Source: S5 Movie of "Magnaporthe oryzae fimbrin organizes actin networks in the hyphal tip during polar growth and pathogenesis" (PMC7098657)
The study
The authors use live-cell imaging, gene deletion and rice infection tests to ask what the actin cross-linking protein MoFim1 does in Magnaporthe oryzae, a filamentous fungus whose hyphae extend at their tips.

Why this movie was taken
It belongs to the growth-rate measurements, in which the distance grown by hyphae over 60 min was measured. Three panels are stacked vertically: A (top), wild type (strain Y34); B (middle), the Mofim1 knockout mutant; C (bottom), the complemented strain, meaning the mutant with MoFim1 put back under its native promoter. Hyphae were cultured overnight in liquid complete medium and imaged on a Zeiss LSM880 with a 20x objective. The images are greyscale and look like transmitted light; no fluorescent marker is mentioned for this movie. The clock (min:s) is printed in panel A only and runs from 00:00 to 59:00 over 60 frames, about 1 min apart. The scale bar, in panel C, is 25 µm according to the caption.

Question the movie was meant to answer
How far and how fast do hyphae of each strain extend over the hour, and do the strains differ?

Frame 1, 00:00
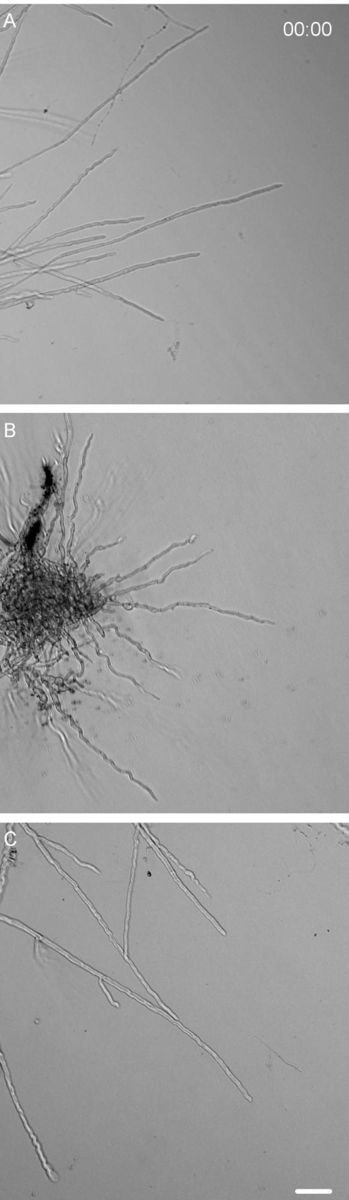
Each hypha is a walled, tubular cell chain that lengthens only at its apex. Turgor pushes on a soft tip wall while secretory vesicles, carried along microtubules and actin, deliver membrane and wall-building enzymes there. In other filamentous fungi, actin cables feed the vesicle cluster at the tip (the Spitzenkörper), and a collar of actin patches just behind it takes up excess membrane and recycles polarity proteins. Fimbrin cross-links actin filaments in such patches and can bundle them in cables, so losing MoFim1 could slow extension or make its direction unstable. The hour of filming tests the first directly, and the complemented strain tests whether any defect is due to MoFim1.

At the start, all three strains have built polarised hyphae, so MoFim1 is not essential for making a tip. Wild-type hyphae run long and nearly straight, as expected if the growth axis has been held steady. The mutant's hyphae are wavier and radiate from a dense, tangled mass, which hints at less stable direction or closer branching, although colony age or a different part of the mycelium could contribute. Complemented hyphae are mostly straight again, with rounded tapering tips and a short, bent side branch in the close-up. Speed cannot yet be judged.

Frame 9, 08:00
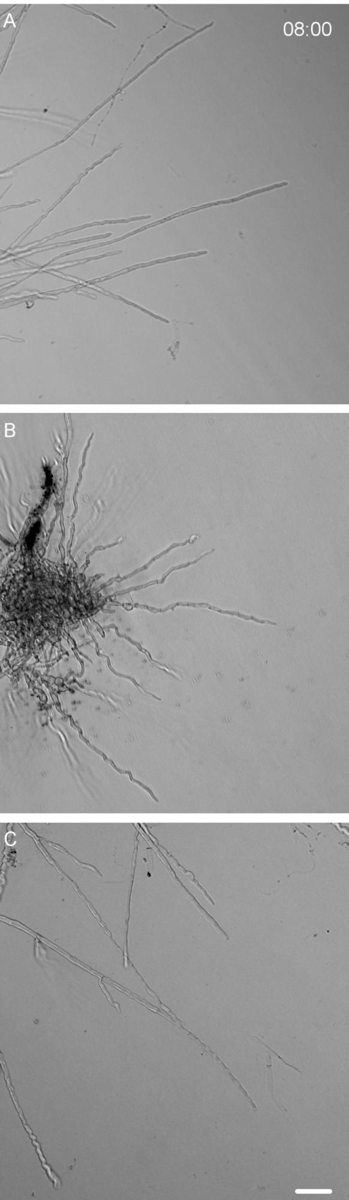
The first eight minutes already separate the strains by tip extension. Wild-type apices keep adding wall and membrane, and most tips advance roughly 3-5.5 µm, about 0.4-0.7 µm/min, along their existing axes. Complemented hyphae move comparably, with clear tips gaining about 3-6.5 µm. A hypha that seemed to end at a junction is a separate tip, which extends across its neighbour. The mutant's leading tips advance only about 1 µm or less, close to what can be resolved here, but most shift outward by a similar small amount, so their growth is very slow rather than stopped.

Turgor without enough vesicle delivery or wall softening at the apex would give this pattern. Losing MoFim1 probably weakens the actin-dependent delivery or recycling, but the movie does not show actin. Crowding in the mutant's dense mass could also contribute. The complemented hyphae fade because focus drifts; their continued elongation argues against collapse.

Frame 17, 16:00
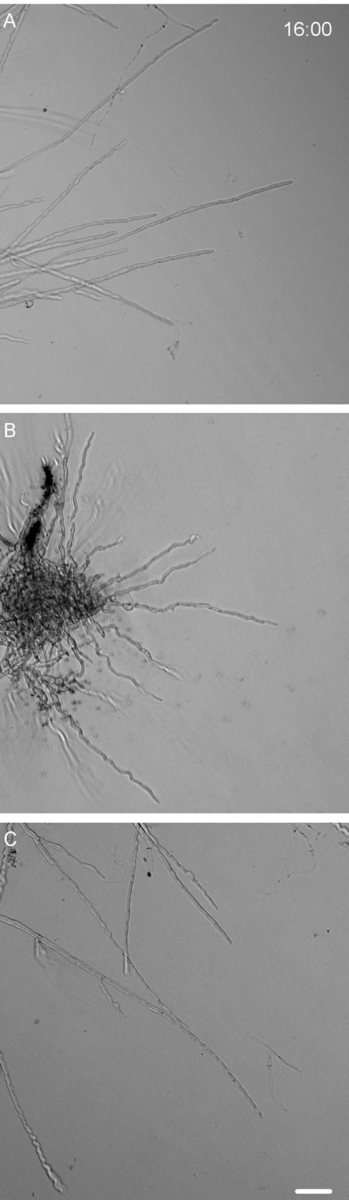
Wild-type and complemented hyphae keep adding wall at their apices at about the same pace as before, so their delivery of membrane and wall-building enzymes seems to be sustained. Wild-type tips gain roughly 2-5 µm in these eight minutes, and complemented tips about 3-6.5 µm, without visible jumps or pauses. Bends and branch junctions behind the tips stay in place, which places the extension at the apex, where the wall is still soft. On one of the paired complemented hyphae a small bulge has become visible on the flank, well behind the tip. It is probably a new branch site, where the hardened side wall must be softened again.

The mutant's leading tips again move only about 1 µm, and no new branch is clearly visible. A second slow interval makes a brief pause unlikely and suggests a lasting limit on tip growth, probably in actin-dependent vesicle supply or endocytic recycling. One mutant tip has bent sharply away from the heading it had at the start, so its growth axis is unsteady as well as slow. The outermost tips lie in open medium, so crowding, which I raised earlier, is a weak explanation, though colony age or nutrient supply could still contribute.

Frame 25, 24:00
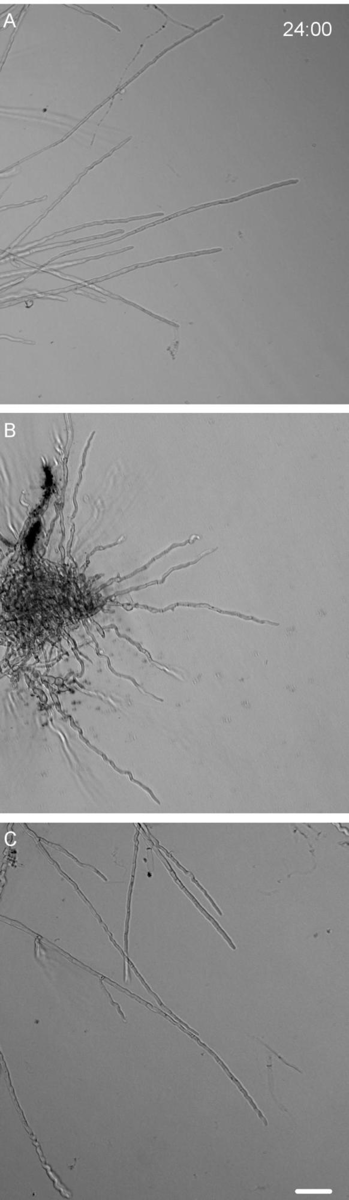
Polarised extension continues at a steady pace in wild-type and complemented hyphae, while the mutant's tips creep. Most wild-type apices advance about 3.5-6 µm along their established axes, though one manages only about 2 µm. Complemented apices mostly gain 4-6 µm. Putting MoFim1 back has therefore restored forward growth, which argues against an unrelated mutation as the cause. Heading is a less clear test, because some complemented and wild-type hyphae are wavy too.

The mutant's long wavy hypha below the mass gains about 1 µm, and its kinks keep their positions. These kinks are hardened wall, a record of earlier changes in heading at the tip rather than bending now. Roughly 90-100 µm of this hypha extends beyond the mass. At about 0.12 µm/min that takes around 13 hours, close to an overnight culture, so its tip need not have grown faster in the past. Colony age or nutrient depletion could still add to a defect in actin-dependent delivery or recycling. The mutant's tips show no bursting or obvious swelling, so slow extension has not visibly become uncontrolled expansion.

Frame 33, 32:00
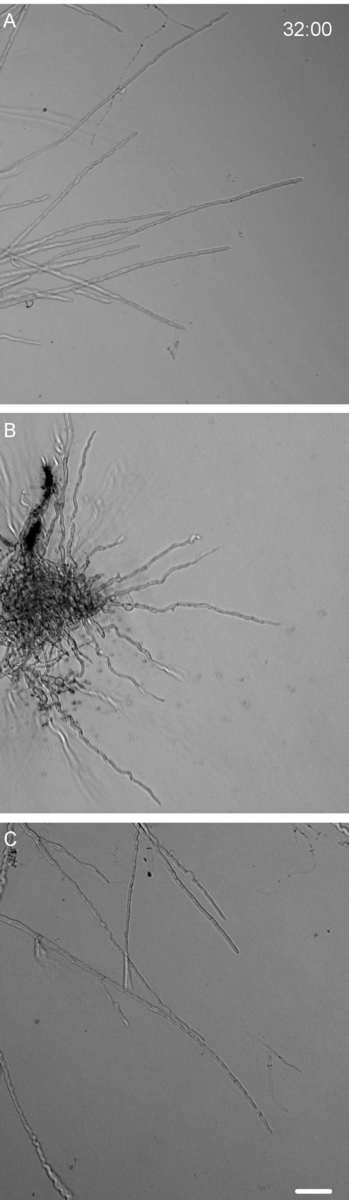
Tip extension goes on at strain-specific rates. Most wild-type apices add about 3-6 µm and most complemented apices about 4-7 µm, gradually. Neighbouring tips differ within each strain, so each apex probably works from its own balance of vesicle supply, turgor and wall softening. One wild-type tip gains only about 2 µm, and one complemented side hypha drops to about 1.5 µm, roughly half its pace at the start. The mutant's outermost tips shift by about 1 µm, in keeping with very slow but persistent polarised growth.

New growth sites also arise on hardened flanks. The bulge on the paired complemented hypha now stands out as a short side branch, which lengthens far more slowly than the established tips. In wild type, a small peg becomes visible on the side of a wavy hypha as the tip of a neighbouring hypha approaches. That could be an ordinary branch or the start of a contact between the two.

The kinked complemented side branch lengthens about as fast as straight hyphae while its older bends stay fixed, so an uneven outline is compatible with full-speed delivery. Another complemented tip reaches a neighbouring hypha without turning. Its differing focus suggests another depth, so neither contact nor fusion can be inferred.

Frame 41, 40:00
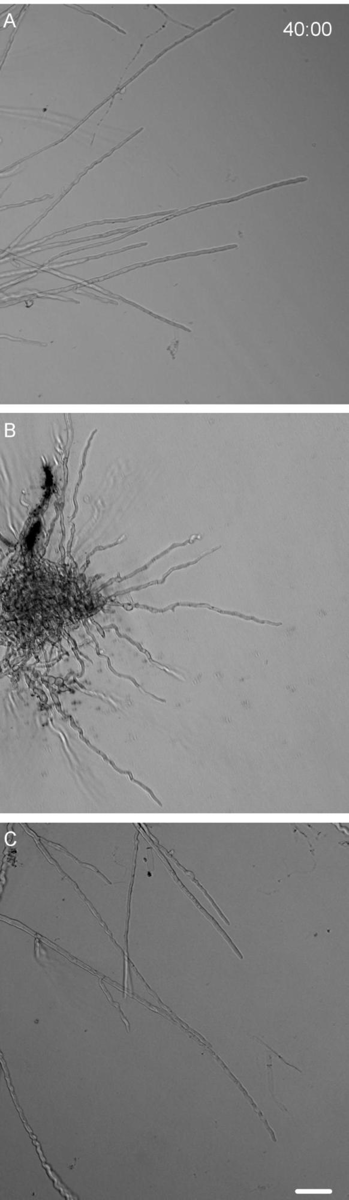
Wild-type and complemented hyphae still supply their apices with enough membrane and wall material to extend steadily, while the mutant's tips barely creep. Most wild-type tips gain about 3-6 µm and the clearest complemented tips about 4-6 µm, with no sustained pause. After 40 minutes neither strain shows an overall slowdown, so turgor and nutrients are probably not becoming limiting; the one complemented side hypha that has slowed looks like a local change. The complemented tip that reached its neighbour keeps its heading and pace as it begins to overlap it, which favours crossing at another depth over contact or fusion.

The wild-type peg grows outward beside its parent hypha, while the approaching tip continues in a zigzag toward it. The complemented side branch also gets longer, but slowly.

The mutant's outermost tips again shift by about 1 µm. Short side stubs on its radiating hyphae, possibly young branches, do not visibly lengthen. If they are branches, the mutant can set up a new growth site but does not drive it outward, which would fit weak actin-dependent delivery or endocytic recycling at every apex. Dormant or aborted branches in an older colony remain possible, and because even the complemented branch grows slowly at first, the comparison is only suggestive.

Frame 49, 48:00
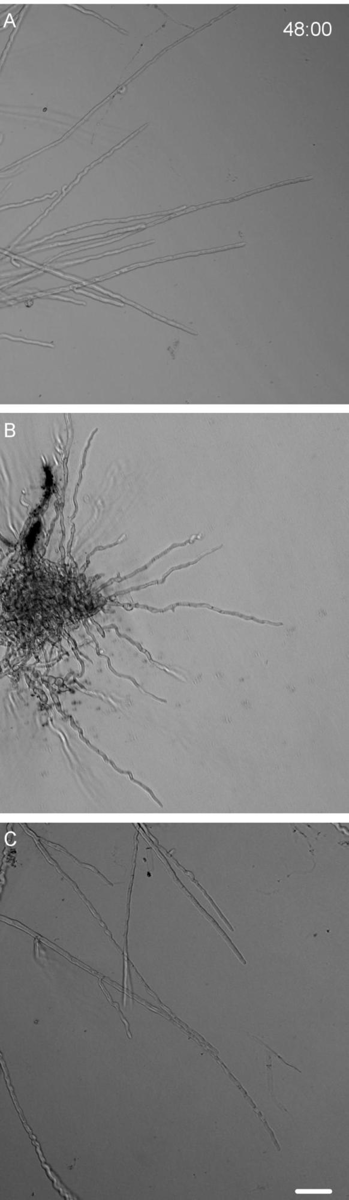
Wild-type and complemented apices still turn turgor and vesicle supply into steady extension, with no general sign of exhaustion after 48 minutes. Most wild-type tips gain about 3.5-5 µm, although a focus shift late in the interval makes their ends less certain. Complemented tips mostly gain 4.5-7 µm, with the kinked side branch among the fastest; the slowed side hypha adds only about 1.5 µm. The complemented tip overlapping its neighbour now reaches past it on the same heading, which further supports crossing rather than fusion.

In wild type, the approaching tip changes heading again and now points toward the neighbour's peg, which has lengthened into a short side branch. Such a meeting would fit tip-to-branch attraction before hyphal fusion, known in mature Neurospora colonies (PMC13075794), but this hypha zigzags all along its length, so the turn may be chance.

The mutant's outermost tips creep forward about 1 µm, and the short side stubs near the mass still do not lengthen. The tip that had hooked over turns again, back outward. Its apex therefore keeps polarity while its axis wanders, and wall is added slowly, probably because apical delivery or endocytic recycling is weak without MoFim1.

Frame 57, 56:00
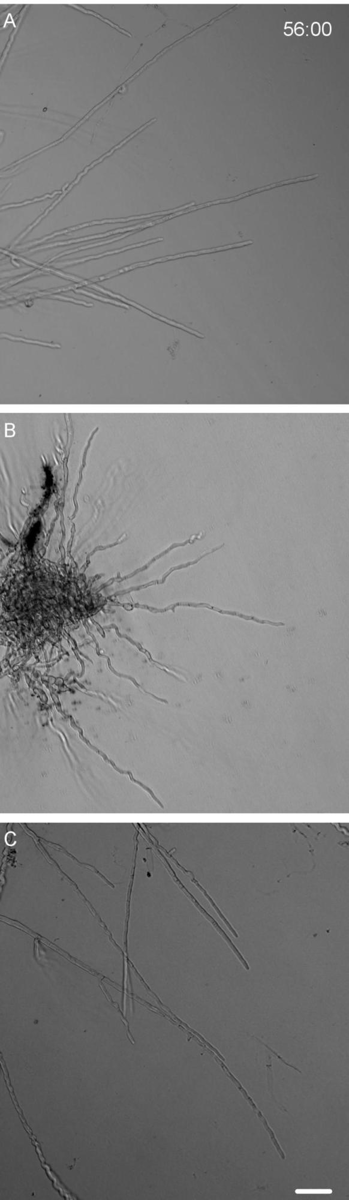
All three strains approach the end of the hour growing at much the same pace as they began, so most apices seem to have held a stable balance of delivery, recycling and wall softening. Most wild-type tips gain about 3-5.5 µm and most complemented tips about 4.5-7 µm. The mutant's outermost tips creep about 1 µm, and its side stubs stay unchanged.

One wild-type tip stops being free: at about 52-54 min it meets its neighbour at the base of the new side branch and does not pass beyond it. This looks like a hyphal contact and perhaps an early fusion, but no opening or flow of contents between the cells can be seen, so crossing and simple blockage remain possible.

Over the intervals so far most wild-type tips have run at 0.45-0.7 µm/min, most complemented ones at 0.5-0.8 and the mutant's at 0.07-0.15, about a fivefold deficit that MoFim1 reverses. One field per strain cannot show that complemented hyphae truly outpace wild type.

Thin transverse bands on the mutant's radiating hyphae look like septa. If so, these cells can still build cross-walls, which need an actin ring in other fungi, so losing MoFim1 probably impairs apical actin functions without abolishing all actin-dependent growth.

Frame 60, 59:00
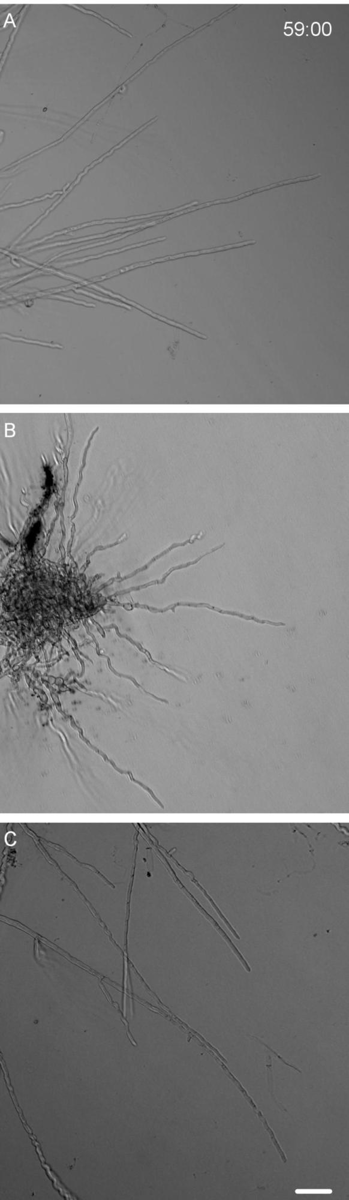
Wild-type and complemented apices are still inserting membrane and wall as filming ends. In these last three minutes most clear tips gain roughly 1-2 µm along unchanged headings, matching their earlier pace. The wild-type tip that met its neighbour stays abutted to it beside the short side branch, without growing past. The complemented side branch is now a distinct stub, still small beside the established hyphae. The mutant's outermost tips advance less than half a micrometre, as expected at about 0.1 µm/min, so this fits continued slow growth but cannot exclude a pause. Single steps in the mutant lie near the resolution limit, but the hour's total of about 4-9 µm per tip does not, so a deficit of about fivefold is sound for these hyphae.

The mutant's wavy hypha keeps its narrow tip and fixed kinks, so polarity holds while extension is poor. Slow tips combined with continued branching could also explain the dense mycelial mass, since branches would sit close together, but I see no new branch on the mutant's outer hyphae in this hour. Recovery in the complemented strain ties the speed defect to MoFim1. Whether weak endocytic recycling, disordered actin cables or both cause it needs labelled actin and vesicles.

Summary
Hyphae lengthen at their apices, where turgor expands soft new wall while vesicles deliver membrane and wall-building enzymes; older wall behind stays rigid. Fimbrin cross-links actin. In M. oryzae, MoFim1 has been placed in patches, the subapical collar and the Spitzenkörper region, and reported as required for endocytosis (PMC10803693). At 00:00 all three strains have polarised hyphae: long and mostly straight in wild type, wavier around a dense mass in the Mofim1 mutant, and mostly straight in the complemented strain. From the first minutes, wild-type and complemented tips advance steadily while mutant tips creep, and the contrast holds to 59:00 without an overall slowdown. Established bends stay put in all strains. A new side branch emerges slowly on a complemented hypha. In wild type, a tip meets a neighbour beside a newly formed side branch at about 52-54 min. Without MoFim1 the apex therefore keeps its polarity but extends slowly and, in at least one tip, turns repeatedly. Weak vesicle delivery or endocytic recycling is the probable cause. The movie does not show actin, so it cannot distinguish these.

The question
The strains differ. Over 59 min most wild-type tips gain about 26-40 µm (0.45-0.7 µm/min), with two slower ones at about 15-20 µm. Most complemented tips still in view gain about 30-48 µm (0.5-0.8 µm/min), with one at about 16 µm that slows during the hour. Seven outer mutant tips gain about 4-9 µm (0.07-0.15 µm/min). The movie answers clearly for these hyphae: roughly fivefold slower without MoFim1, and restored by returning it. It answers only partly for the strains, because each has one field, the only scale bar is in the complemented panel, and the mycelia look different in density. Two other movies of this study, each showing a single tip per strain under fluorescence, agree in direction: mutant tips advance about 0.2-0.3 µm/min against about 1.3 in wild type. Slower colony growth of the mutant, rescued by MoFim1, is also reported independently of this movie (PMC10803693).

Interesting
1. The mutant's slow tips do not burst, and most stay narrow at this resolution. Wall softening or turgor may be reduced in step with delivery. Finer changes in width could be missed: in the labelled-actin movie of this study, a mutant hypha alternates bulbous segments with a thin neck. Test: measure turgor by incipient plasmolysis, and image labelled vesicles and wall synthases at the tip.

2. The mutant's hyphae carry fixed bends, and one tip turns repeatedly while advancing only about 5 µm. The Spitzenkörper may wander when actin is poorly cross-linked. In the labelled-actin movie, actin in the mutant apex starts as a broad patch and later concentrates where a narrow tip pushes out, which fits. Some wild-type and complemented hyphae also zigzag, so confidence is low to moderate. Test: track a Spitzenkörper marker such as FM4-64 with Lifeact in matched young colonies, and compare heading changes per micrometre grown.

3. Tips in one field differ about threefold in extension in both fast strains, so each apex may have its own supply. The difference looks real; its cause is a guess. Test: relate tip speed to hyphal rank, distance to the first septum and MoFim1-GFP level at the tip.

4. The wild-type tip that meets its neighbour's side branch and stops may be starting hyphal fusion, but only contact in projection is visible. Test: image differently labelled nuclei or cytoplasm and look for mixing.

